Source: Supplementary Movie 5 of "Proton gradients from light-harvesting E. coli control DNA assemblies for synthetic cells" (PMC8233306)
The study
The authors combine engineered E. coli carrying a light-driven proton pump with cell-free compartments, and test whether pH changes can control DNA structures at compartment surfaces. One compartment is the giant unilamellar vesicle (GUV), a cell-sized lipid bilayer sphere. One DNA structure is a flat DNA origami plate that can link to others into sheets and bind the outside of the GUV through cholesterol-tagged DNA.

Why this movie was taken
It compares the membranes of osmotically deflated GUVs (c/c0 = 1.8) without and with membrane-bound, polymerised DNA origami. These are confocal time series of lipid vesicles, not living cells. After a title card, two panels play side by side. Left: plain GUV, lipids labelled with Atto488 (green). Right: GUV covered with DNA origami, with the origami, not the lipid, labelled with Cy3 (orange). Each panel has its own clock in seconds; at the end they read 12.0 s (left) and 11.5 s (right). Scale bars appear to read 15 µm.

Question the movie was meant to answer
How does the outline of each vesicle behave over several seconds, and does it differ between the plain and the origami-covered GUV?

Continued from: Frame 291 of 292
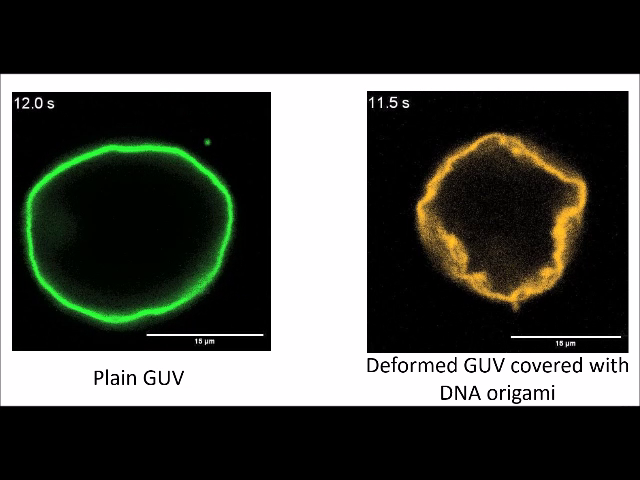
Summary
Deflation leaves each vesicle with more membrane than its volume needs. A bare fluid bilayer can spend this spare area on thermal bending, whereas a linked DNA shell can store it as buckles. From 0.0 to 12.0 s the bare bilayer reshaped at every half-second step. Its upper-right shoulder dented by 2.0 s, opened into a long slope by 5.5 s, rounded by 6.0 s and hollowed again later. The crown's left side sank by nearly 1 µm at 6.5 s. A narrow lower-left notch came at 7.5 s, and a lower-right one formed at 9.0 s and smoothed by 10.0 s. Slower changes underlay these: the section was broad at 0.0 s, nearly round at 3.5-5.5 s and broad again by 8.5-12.0 s. The origami shell started crumpled and kept its corners, right-hand dent, folds and basal tag from 0.0 to 11.5 s and at 14.5 s, while turning and drifting slightly as one body. Elastic links between plates probably hold it, through cholesterol anchors to the bilayer. How the crumpling formed was not filmed here. In the study's Supplementary Movie 8 a round GUV gains flat, thickened facets as plates link, but it also shrinks, so linking and volume loss may both contribute.

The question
The outlines clearly differ. The plain GUV bends in and out by roughly 0.5-1 µm within half a second to seconds, while the origami-covered GUV keeps a fixed, crumpled outline. At a given angle the radius varies over time by about 0.34 µm (standard deviation) in the plain vesicle and about 0.08 µm in the coated one, a roughly fourfold difference that includes the shell's slow turn and imaging noise. The paper's supplement reports about threefold lower fluctuation across five vesicles. Frames 154-222 show the contrast; 225-291 replay them. Frames 170, 253 and 291 make a compact comparison. The movie answers the descriptive question clearly for this pair, but supports the title card's claim of suppression only partly. It shows one vesicle of each kind, with different molecules labelled. It cannot separate plate linkage from DNA binding alone, or confirm equal deflation. In the study's Movie 7 a GUV bearing origami before linking stays round over 160 minutes, but that GUV is taut-looking and sampled every few minutes.

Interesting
First, the shell moves as a unit. It turns gradually by about 3 degrees and drifts about half a micrometre over 14.5 s, carrying its apex by about 1 µm while the folds keep their arrangement. This fits slow Brownian turning or weak flow acting on a solid-like body; I am confident of the motion, less of its cause. Tracking several folds in fast z-stacks would separate rotation from focal drift.

Second, the Cy3 signal is uneven: the upper-left shell is thin, while the right and lower flanks carry thick bands and inner folds. Buckling may concentrate where the sheet is weaker, or plates may overlap there. The pattern is clear, its cause uncertain. Two-colour z-stacks before and during deflation, with labelled lipid, would show whether the bilayer follows each fold.

Third, the bare membrane's bends lose memory at a rate set by their size. Whole-vesicle bends, two or three around the outline, stay correlated for more than a second, while bends about 8 µm from crest to crest, ten around the outline, are already unrelated after half a second. This ordering is what bending elasticity against water drag predicts, although 25 samples cannot give precise times and focal drift could slow the broadest modes. Longer, faster recordings of many vesicles, analysed mode by mode, would test it, with volumetric imaging to exclude focus changes.

